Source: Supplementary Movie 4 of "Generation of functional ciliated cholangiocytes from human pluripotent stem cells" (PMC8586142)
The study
The authors differentiate human pluripotent stem cells into cholangiocytes in flat culture, then grow detached clumps of these cells in liquid culture, where they form 3D cysts. They test how far the cells resemble mature bile duct cells, including how they handle intracellular calcium.

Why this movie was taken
ATP is present in bile and can act on P2Y receptors of cholangiocytes, so the authors tested it on the cysts. The cells come from a human embryonic stem cell line carrying the calcium sensor GCaMP3 (green, brighter when intracellular calcium rises). Cysts were embedded in type 1 collagen gel just before the assay, given ATP (20 µM in the methods) and imaged on a confocal microscope. Single panel, green channel only. The clock at lower right runs from 0:00 to 4:01, apparently minutes:seconds, over 465 frames (about 0.5 s apart if so). There is no scale bar, and the moment of ATP addition is not marked.

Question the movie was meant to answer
Does the calcium signal in the cyst cells change during exposure to ATP and, if so, when, where and in what pattern?

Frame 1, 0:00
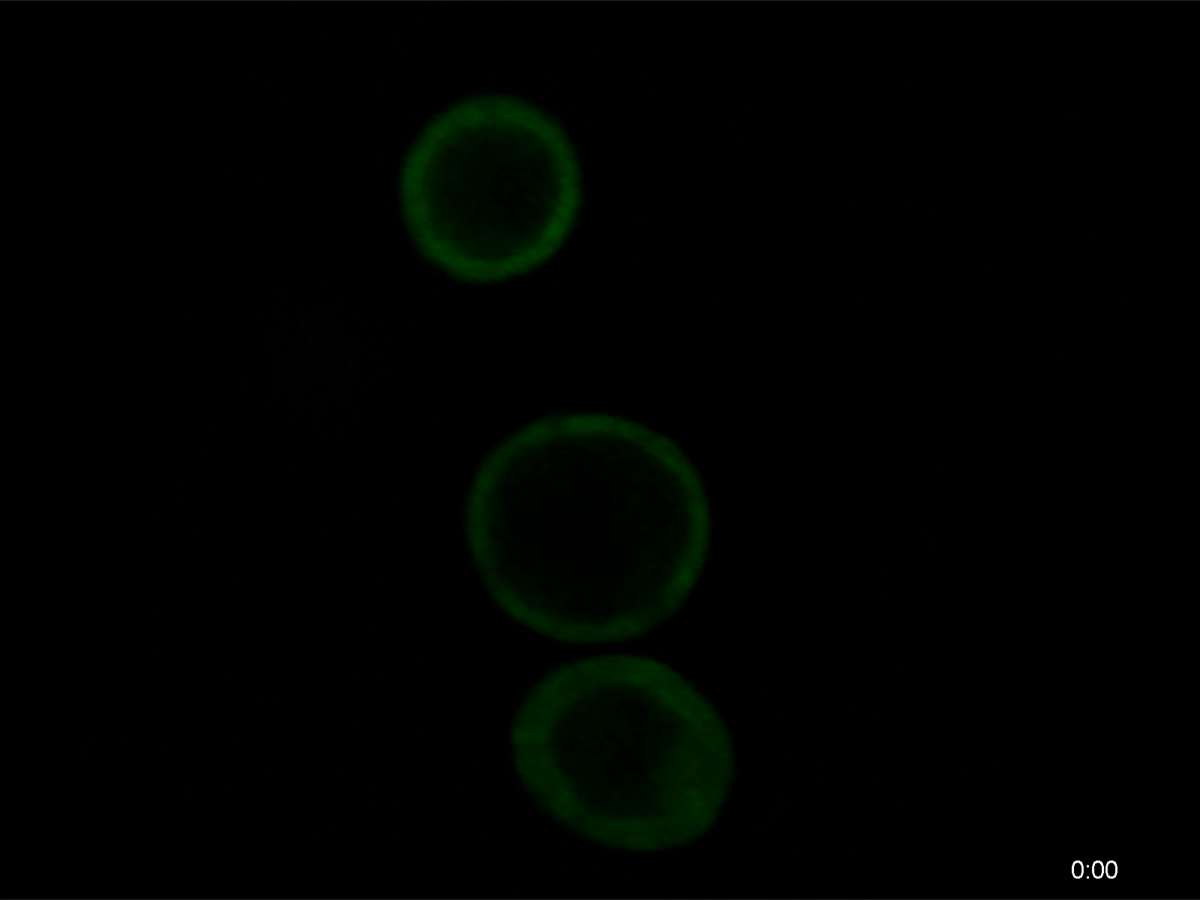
Three hollow cysts of stem-cell-derived cholangiocytes lie at rest, or close to it: GCaMP3 glows weakly and fairly evenly around each wall, with no cell or sector standing out as a calcium hotspot. Each wall is an epithelium enclosing a fluid-filled lumen, which stays dark because the sensor is inside the cells. The cyst at the lower end appears to have a thicker wall, which could be a taller or multilayered epithelium or simply an oblique optical section; single cell borders are not resolved.

In bile ducts, ATP binds P2Y receptors on cholangiocytes. Many of these act through Gq and phospholipase C to make IP3, which releases calcium from the endoplasmic reticulum. The calcium rise opens chloride channels, promoting bicarbonate and fluid secretion, and IP3 or calcium can pass through gap junctions to neighbours. The experiment asks whether these cells have this machinery. ATP added around the gel should meet the cysts' outer surface first, probably the basal side, although polarity is not marked here.

Because the addition time is unmarked, I take this as a provisional baseline. The dim signal fits low cytosolic calcium, but differences between cysts could also reflect sensor expression or focal depth, so each is best compared with itself over time.

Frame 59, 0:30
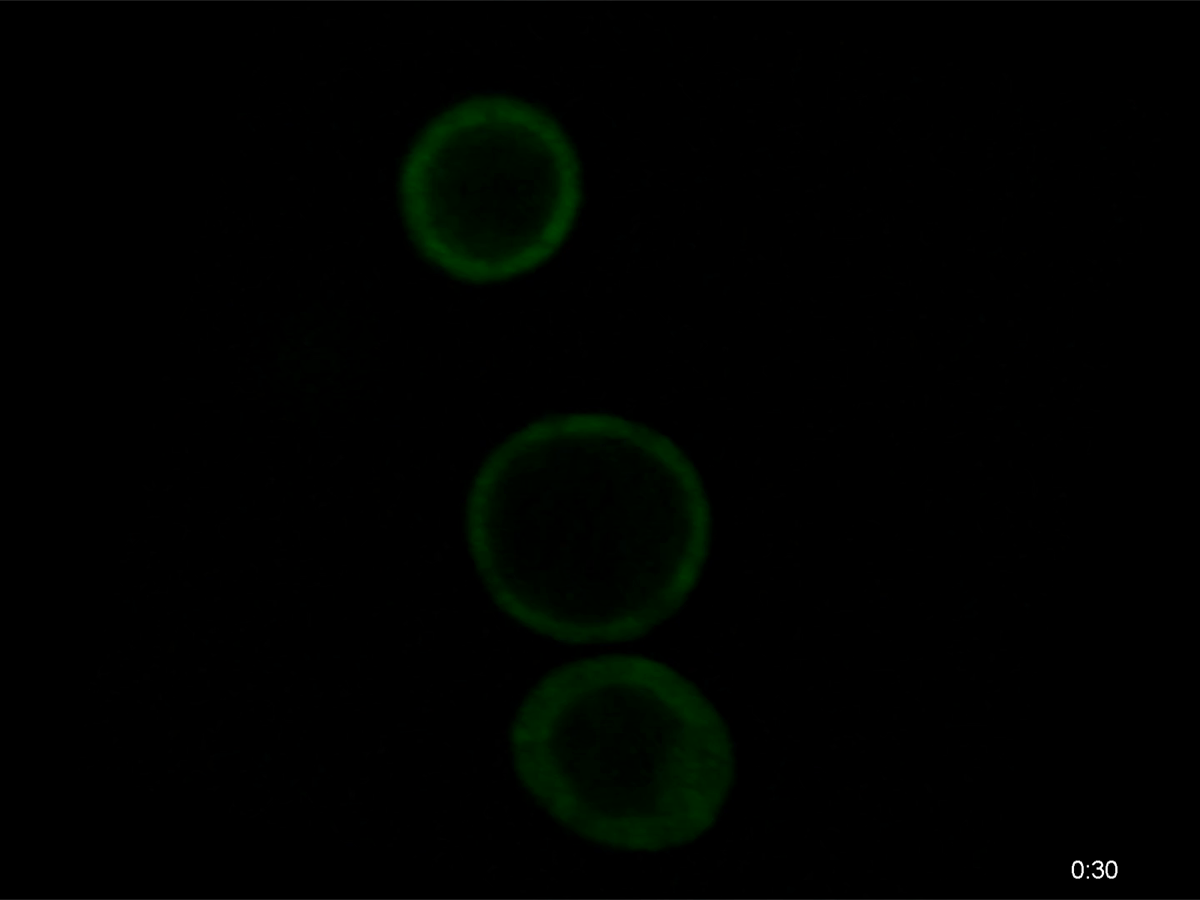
The cholangiocytes hold their calcium steady for these 30 seconds: in all three cysts GCaMP3 stays as dim and as evenly spread around the wall as at the start, with no cell flashing and no wave travelling along the epithelium. Cyst outline and lumen size also stay the same, so there is no visible swelling or contraction.

This strengthens the reading of the first frame as a resting baseline, and suggests that the cells have little spontaneous calcium activity large enough for this sensor to show. In other cells, P2Y-driven calcium release usually starts within seconds of ATP reaching the receptors, so the simplest guess is that ATP has not yet been added or is still diffusing through the collagen. An unresponsive epithelium would look the same so far, and the unmarked addition time means these cannot yet be separated. The steady signal also argues against notable bleaching or focus drift, which makes any later rise easier to trust.

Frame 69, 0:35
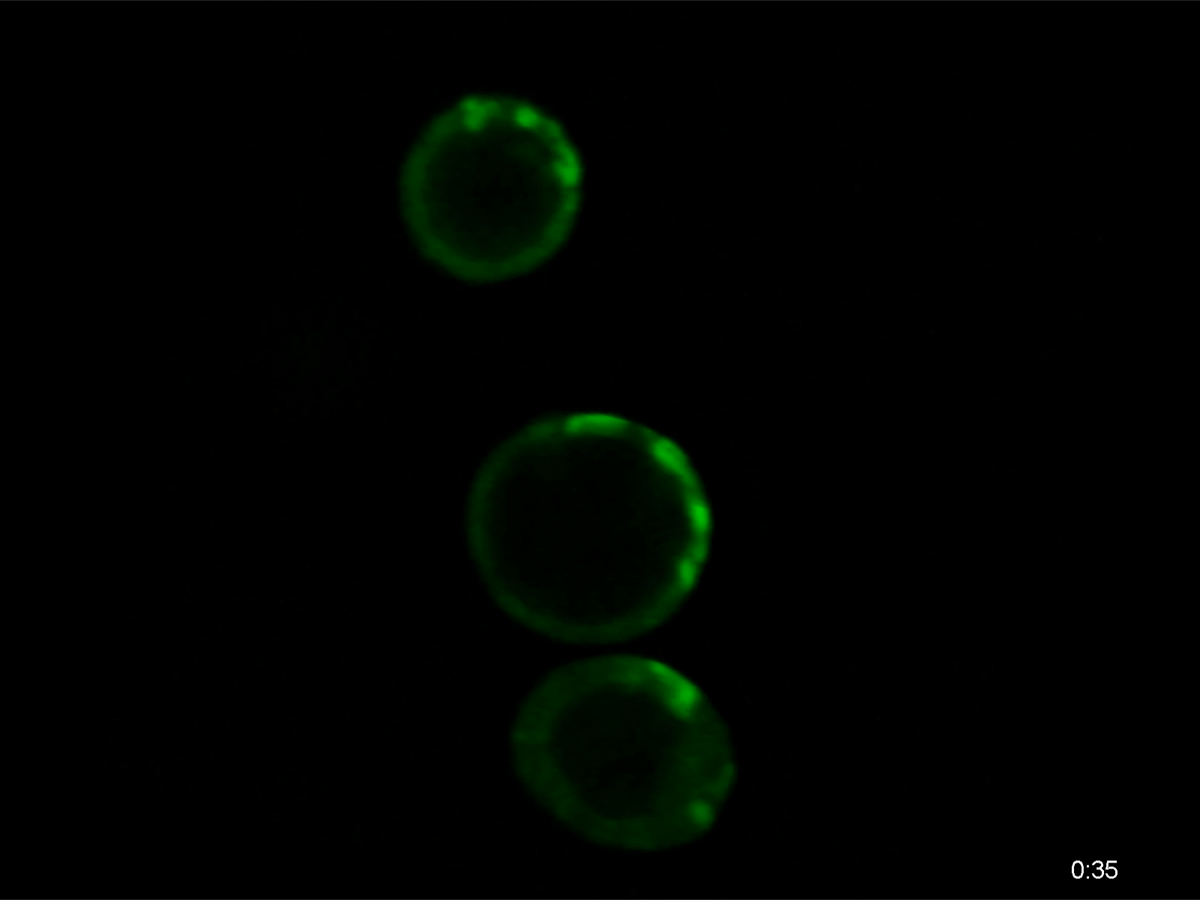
Cholangiocytes in all three cysts now raise their cytosolic calcium almost together, most probably because ATP has just reached them. At 0:32 a jolt displaces the middle and lowest cysts sideways for a single frame, the only such knock so far, and it probably marks the fluid being added. GCaMP3 is still at baseline at 0:33. At 0:34, about two seconds after the jolt, a spot brightens in the uppermost cyst, then several separate spots light up in the middle cyst within about half a second, and the lowest cyst follows just behind. By 0:35 the spots are brighter and broader, while much of each wall remains near rest.

The responding cells lie mainly on the same side of every cyst. Since the cysts do not touch, this shared timing and orientation points to a stimulus diffusing in from that side, rather than spontaneous firing. Within a wall, the separate starting points suggest that cells, or small groups, respond on their own, with the most exposed or sensitive first; spread through gap junctions could be filling the gaps.

The speed fits P2Y-driven store release, though GCaMP3 cannot exclude calcium entry, and the jolt keeps a mechanical effect of adding fluid open. An unresponsive epithelium is now ruled out.

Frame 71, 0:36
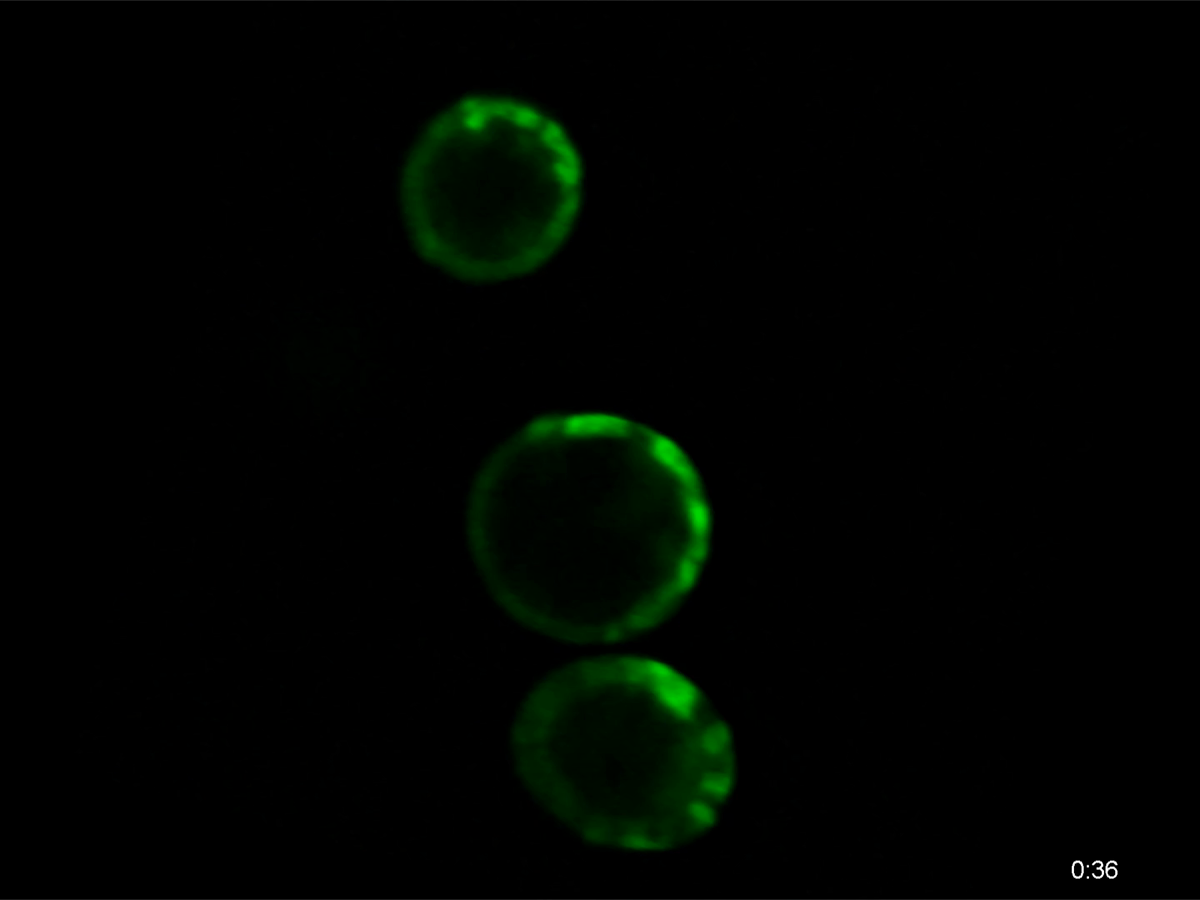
The calcium response is recruiting more cholangiocytes along each wall within about a second, while the first responders keep their calcium high. In the middle cyst GCaMP3 rises between the earlier spots and then along the adjoining stretch of wall, and a fresh patch appears beyond the spot at the other end of the lit arc. The response therefore advances both ways around the epithelium, while the far side stays near rest. In the uppermost cyst the spots are merging into an arc, and the rest of the wall begins to brighten faintly.

The lowest cyst lights up more patchily. Several compact units, probably single cells, switch on with dimmer gaps between them, followed by patches along the adjoining wall. Such skipping argues against strict neighbour-to-neighbour relay as the only mechanism. ATP arriving around the outside and meeting cells of unequal sensitivity explains it better, although gap junctions or ATP released by responding cells could add to the spread.

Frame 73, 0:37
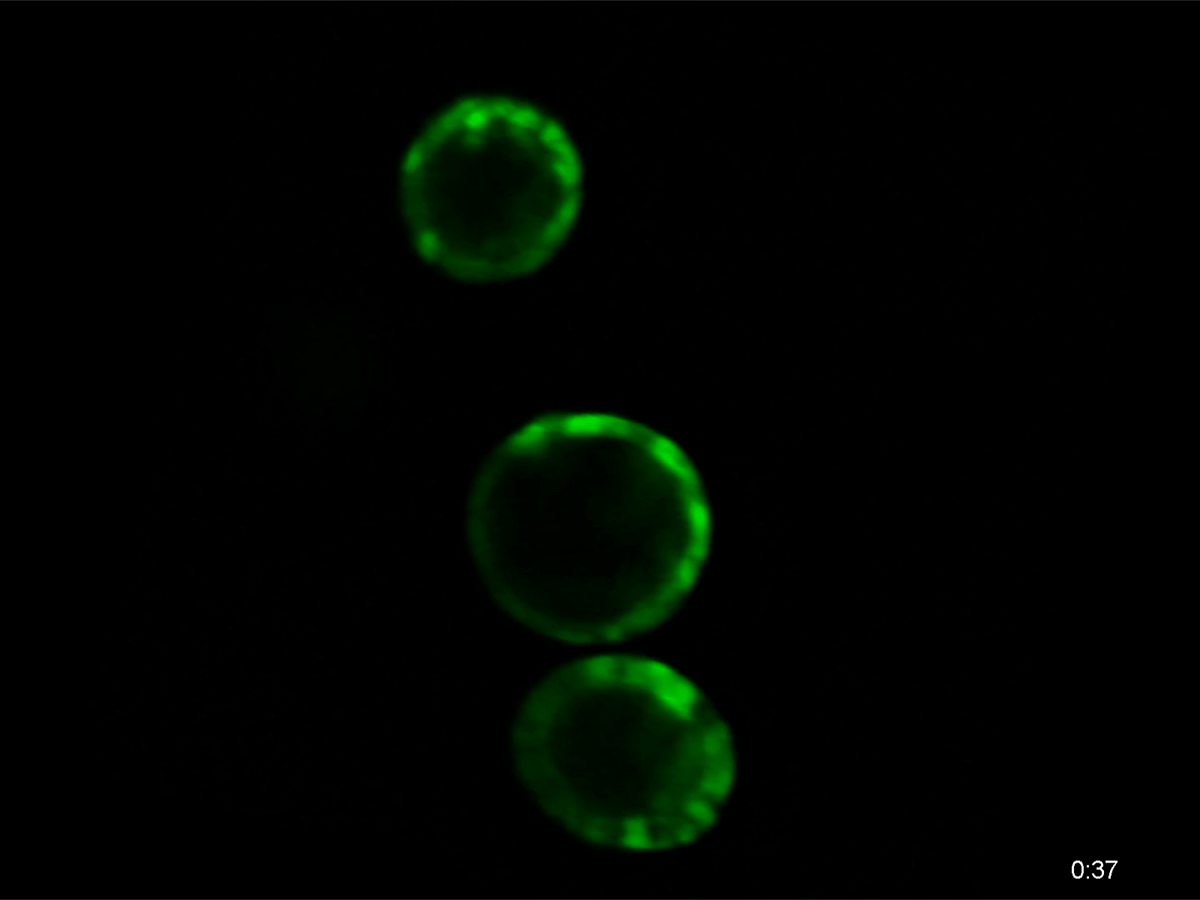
The calcium response has now reached the far side of the uppermost cyst, where cholangiocytes fire as isolated units rather than as the edge of a continuous wave. A compact GCaMP3 spot switches on nearly opposite the first responders, and within about half a second a second one appears on the same far side, with dimmer wall between them. ATP has probably diffused around this small cyst and triggered its more sensitive cells first. A relay through the wall above or below this optical section could also surface as separate spots, so cell-to-cell spread is not excluded.

In the middle cyst the leading patch brightens and recruits a little more wall, but the far side stays near rest, as expected if ATP has further to travel around a larger cyst. In the lowest cyst new patches rise at both ends of the active arc, and the dim gaps between early responders fill in, so those cells were probably delayed rather than unresponsive.

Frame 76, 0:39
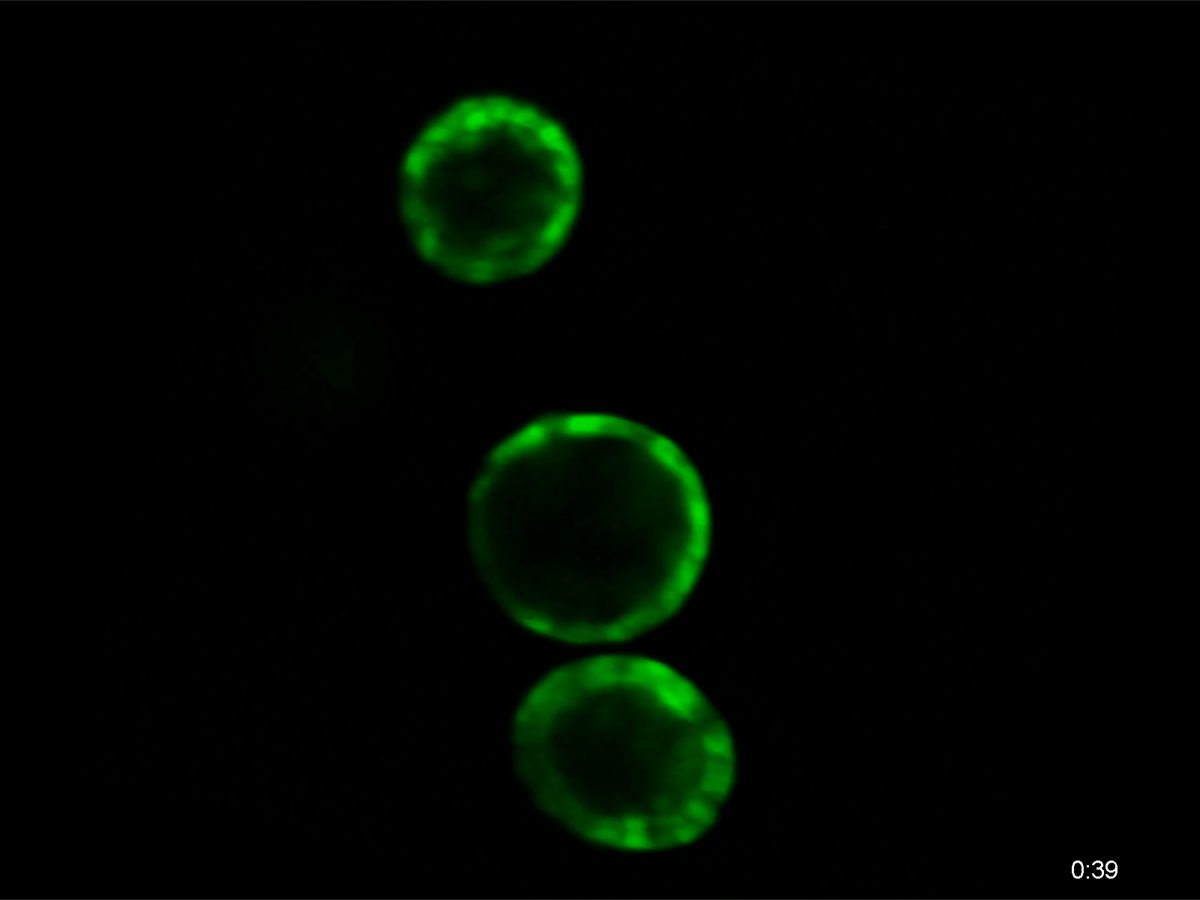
Calcium release is closing in on the far side of each cyst, and the uppermost one is now recruited around almost its whole wall. There the cholangiocytes between the isolated far-side responders raise GCaMP3 over about a second, so those early spots were forerunners of a general response.

In the middle cyst, the active arc lengthens from both ends. At 0:39 a compact patch flares beyond a dimmer stretch of wall, and a weaker rise appears at the opposite end, leaving only the side farthest from the first responders near rest. Two fronts converging on that side fit ATP flowing around the cyst, while the skipped stretch again suggests unequal sensitivity, though relay through cells outside this section remains possible.

In the lowest cyst, a broad adjoining sector brightens more smoothly, where coupling may contribute. One narrow sector between early responders stays dim, so my earlier statement that the gaps fill in was too general. Early responders remain high, indicating sustained calcium rather than a brief spike.

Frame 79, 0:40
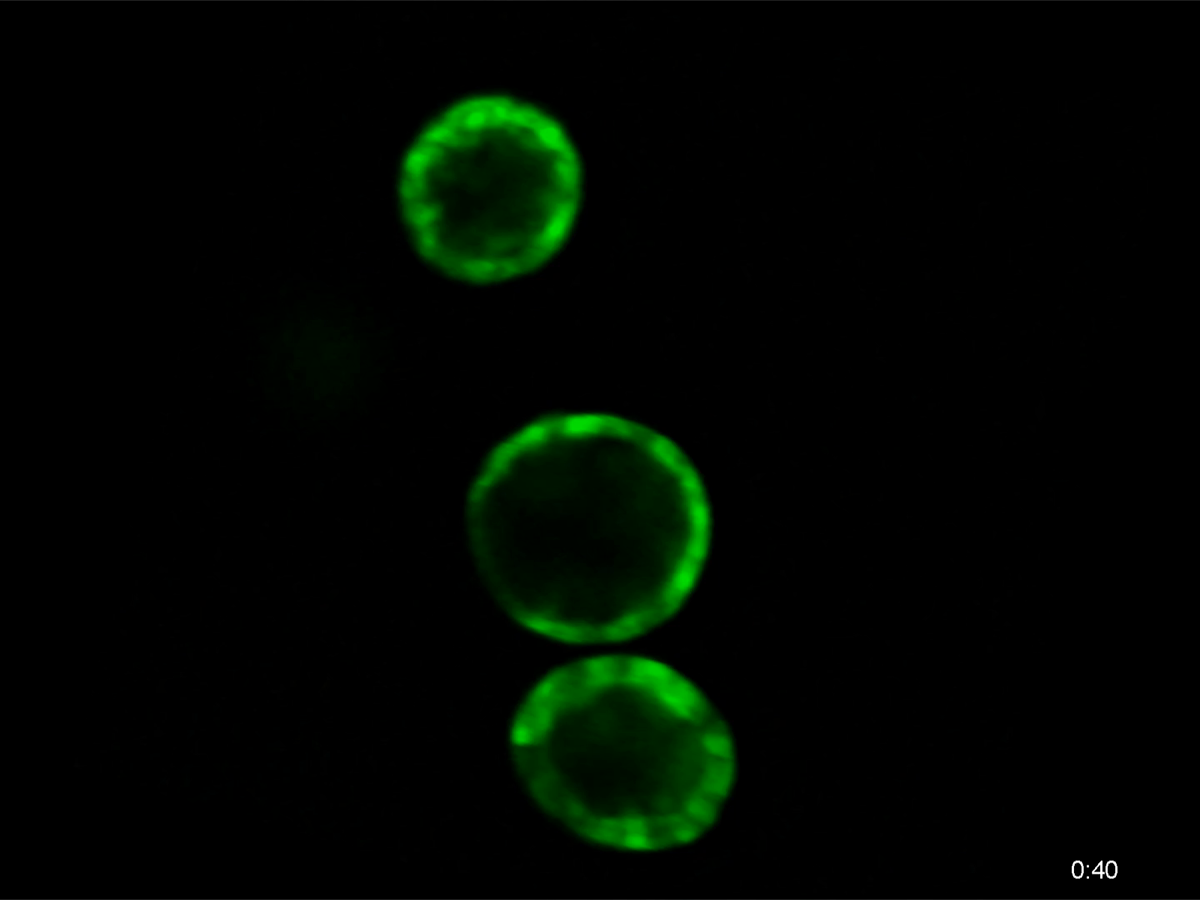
Cholangiocytes in the lowest cyst now mark the edge of the response with an abrupt step. On the side away from the first responders, the wall that was rising smoothly brightens further, and within about half a second a compact spot at its leading end flares, while the wall just beyond stays dim. This sharp limit probably follows a cell border: one cell has passed its threshold for regenerative calcium release and its neighbour has not. The spot is brightest at the outer face of the wall, which fits ATP arriving from outside, although one optical section cannot show where release began.

In the middle cyst, one front creeps along adjoining wall and the skipped stretch behind the opposite patch fills in, so those cells were slow rather than unresponsive; the far side remains near rest. The uppermost cyst completes its ring. The narrow dim sector in the lowest cyst persists, so proximity to responding neighbours is not sufficient to recruit every cell promptly.

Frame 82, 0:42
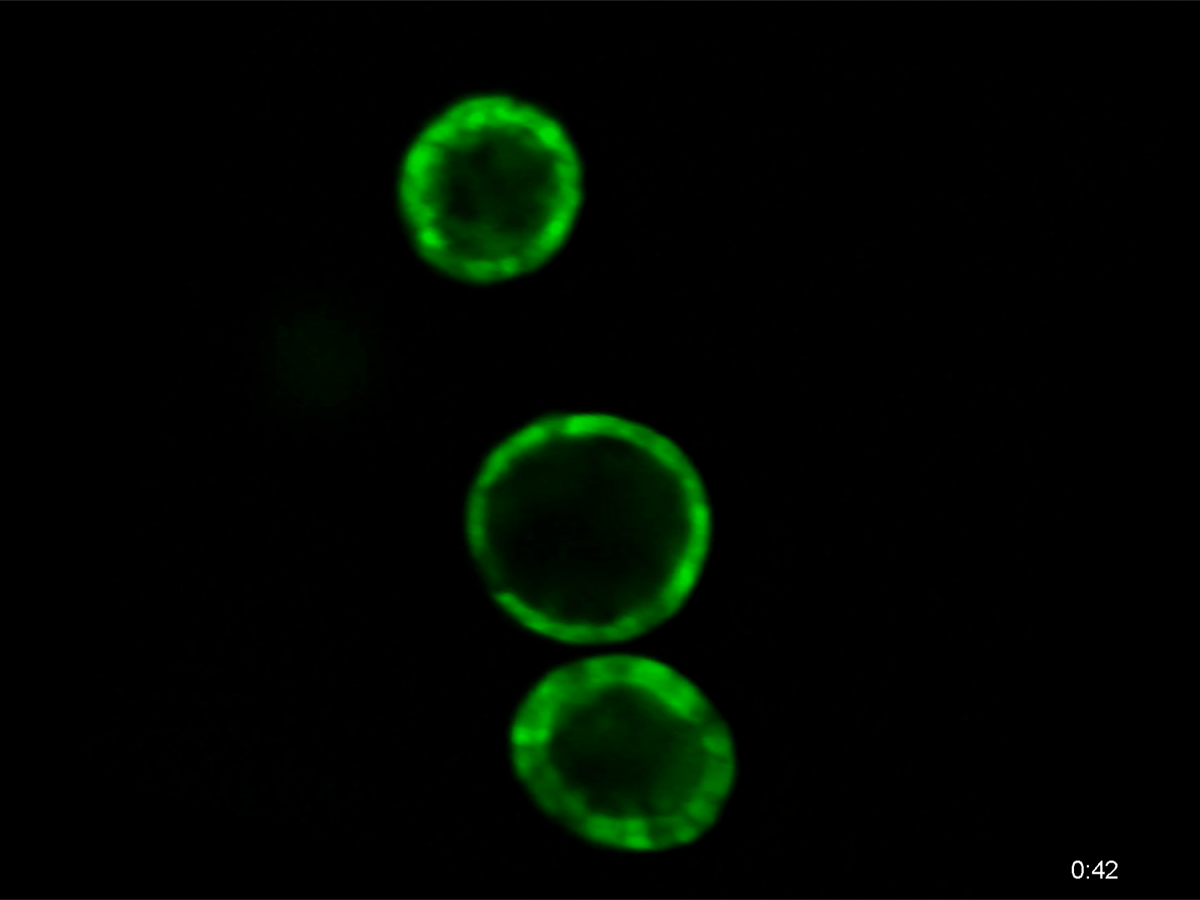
Calcium has now risen around nearly the whole middle cyst, as its two fronts close on the far side. One front runs smoothly along the wall, while the other reaches a new cell or small group that brightens over about a second and ends at a sharp edge; only a short stretch beyond it lags. That stretch is the last to respond, as expected if ATP flows around both sides, though relay between cells could help close the gap.

In the lowest cyst, the edge cell's high GCaMP3 signal spreads from the outer face to the luminal face within about a second. This suggests a wave of store release crossing the cell from a presumably basal start, although a cell border tilted through the section could mimic it. The dim wall beyond then rises moderately, so it was delayed rather than refractory. The narrow dim sector is different: it has levelled off at about twice its resting signal, while its neighbours have risen three- to fivefold. It carries ordinary resting GCaMP3, so these cells respond weakly rather than late.

A late spot brightens in the already recruited uppermost cyst, showing that cells still differ in timing or strength.

